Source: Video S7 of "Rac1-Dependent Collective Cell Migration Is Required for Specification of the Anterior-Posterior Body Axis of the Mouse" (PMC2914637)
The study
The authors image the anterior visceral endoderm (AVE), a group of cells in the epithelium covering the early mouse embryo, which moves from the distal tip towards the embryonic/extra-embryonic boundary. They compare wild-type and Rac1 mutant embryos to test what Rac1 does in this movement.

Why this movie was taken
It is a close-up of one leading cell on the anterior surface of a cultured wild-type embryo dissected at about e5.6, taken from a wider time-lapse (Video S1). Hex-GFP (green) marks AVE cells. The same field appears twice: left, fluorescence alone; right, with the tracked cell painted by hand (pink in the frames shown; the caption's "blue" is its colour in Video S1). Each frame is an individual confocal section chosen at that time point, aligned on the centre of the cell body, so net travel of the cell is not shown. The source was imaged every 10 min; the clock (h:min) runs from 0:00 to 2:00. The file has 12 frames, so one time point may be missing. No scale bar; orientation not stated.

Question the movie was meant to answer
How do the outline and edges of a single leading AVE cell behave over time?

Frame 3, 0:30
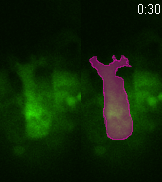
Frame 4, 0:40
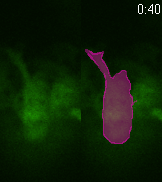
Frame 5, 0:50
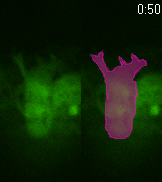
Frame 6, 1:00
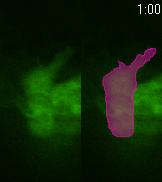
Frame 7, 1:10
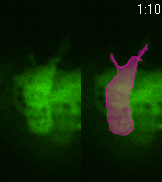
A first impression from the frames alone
Far-side and neighbour-side processes trade places, as if sharing a limited protrusive budget. Seen: at 0:40 only the far-side process is long and the other front corner is a shoulder. At 0:50 both sides carry arms, at 1:00 only the neighbour-side arm is long, and at 1:10 there are thin processes on both sides. The extremes are reciprocal, with a two-armed state between them. Known: competing Rac/Arp2/3-type fronts can limit one another through shared actin or membrane tension. Inference: two front sites compete inside one stable protrusive end, possibly a side-to-side search rather than random turnover. Only one exchange is clear, the sampling is 10 min, and the far-side spike at 1:10 may belong to the flank cell.

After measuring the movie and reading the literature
Leading embryo cell swaps its forward arm sideways
In one migrating cell of the early mouse embryo, seen once, a forward arm on one side is replaced within about 20 minutes by an arm on the other side; this fits the re-aiming the authors already describe, and nothing here shows that the two arms compete for a limited supply.

What cannot be tested comes first: with one exchange, in one cell, at 10-min sampling, no measurement here can show that one arm suppresses the other.

Leading AVE cells push a long basal lamella between their neighbours, tipped by two small horns. In this cell the forward arm changes sides (1 of 1 event). At 0:40 a long far-side arm stands alone; at 0:50 both front corners carry arms; by 1:00 only the neighbour-side arm is long. The swap does not rest on hand painting: in unpainted pixels the far-side arm falls from 23 to 3 grey levels above background between 0:50 and 1:00, and the neighbour-side arm rises from 6 to 21 between 0:40 and 0:50.

Each frame is one chosen optical section, so a lost arm could simply have left the plane. In the z-projected Video S1 the far-side arm is lost too (16.6 to 2.7) and the neighbour-side arm appears (8.9 to 23.1) (coarse registration). The exchange is real. The overlap is less sure: at 0:50 the second arm is weak or absent in the projection, and the far-side spike at 1:10 may belong to a flank cell.

The limited budget is not supported. The negative relation comes from four selected frames (length r = -0.73). Over all frames with protrusions it vanishes (Spearman -0.07), and 43% of shuffled series contain a window that strong. Total length is not constant, and both sides are out together at 0:20, 0:30 and 1:10. Video S6 gives no significant anticorrelation, and 0 of 4 other movies show a second clear swap. In the mutant S13 the sides tend to rise together, not significantly. Weak tests leave competition unsupported, not disproved.

The simplest reading (inference) is one turn of the protrusive front. By eye the main lamella stays on the neighbour side after 1:00, although painted lengths at 1:10 are nearly equal. The source paper says as much: long projections partly retract and extend again at a slightly different angle, with horns collapsing faster than the lamella. Figure S9 prints these frames and dates the directions to 20-40 min and 1:10-1:30. Figure 9C plots one length per cell, without sides. Figure 8 was read only in caption passages.

Competition between arms is known elsewhere: see-saw arms (PMC12757058), split neutrophil fronts (PMC10150694) and alternating Dictyostelium pseudopods (PMC2920832). No such analysis appeared in the AVE passages read (PMC11511681). What is left is one possible overlap of two arms, in one cell. Full stacks every 1-2 min in several leaders would settle it.

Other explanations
1. Competition for a shared actin or tension budget, about 15%. For: r = -0.73 (length, p 0.27) and -0.95 (area, p 0.048) over the four chosen frames. Against: over 0:20-1:30 r = -0.31 (p 0.45), Spearman -0.07 (p 0.87); a 4-frame window with r <= -0.73 appears in 42.6% of shuffles; total length is not conserved (CV 0.39; SD of the 0:40-1:10 total ranks 4th of 24 pairings, weakly in its favour but not significant); both sides are out together at 0:20, 0:30 and 1:10; S6 shows no significant anticorrelation. These tests are weak, so it is unsupported, not disproved. The deciding tests (tension or actin measurement, perturbation, many cells at 1-2 min) cannot be run here.
2. Independent turnover of horns, about 12%. For: the paper says horns extend and collapse faster than the lamella; correlations do not differ from chance. Against: the 0:40 and 1:00 arms are long and the direction change persists.
3. Section choice, focus or embryo roll as cause of the whole swap, about 3%. Against: it survives in Video S1. It does affect single frames, notably 0:50.
4. Flank cell: possible for the 1:10 far-side spike only.

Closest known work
Nearest: PMC2914637 (source, opened as passages): same cell and same turn, reported as retract and re-extend at another angle. Left over: only the possible overlap of two arms at 0:50 in one cell.
PMC12757058 (opened as passages): see-saw oscillations between competing arms of macrophages and endothelial cells on hexagonal networks; the proposed mechanism, but imposed junctions and actin measured.
PMC10150694 (opened as passages): neutrophil-like cells split by an obstacle; two fronts compete and one retracts, tested by optogenetics.
PMC2920832 (opened as passages): Dictyostelium pseudopods split alternately right and left; much faster, thousands of events.
PMC12088397 (opened as passages): model of pseudopods competing for finite actin; theory.
PMC11511681 (opened as passages): lattice light-sheet of AVE basal projections, maximum lengths; no left/right analysis in the passages read.
PMC5450328 (opened as passages): AVE protrusions highly dynamic, present for about an hour.
PMC3274502 (opened as passages): protrusions only as background.
PMC4900667 (abstract opening only): membrane tension limits secondary fronts in neutrophils.

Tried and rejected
Fixed-budget test: summed length or area not conserved. Full-series correlation: null. Shuffle test: a four-frame anticorrelation this strong arises in 42.6% of shuffles. S6 and S13: no significant anticorrelation. Radius-7 outline failed at 0:20, where opening removed the lamella base. S3 at 1 min, by eye: long tapered arms persist, no clear swap seen, but epifluorescence blur hides the tips. Single-section artefact and embryo roll: rejected for the main swap, not for the 0:50 overlap.

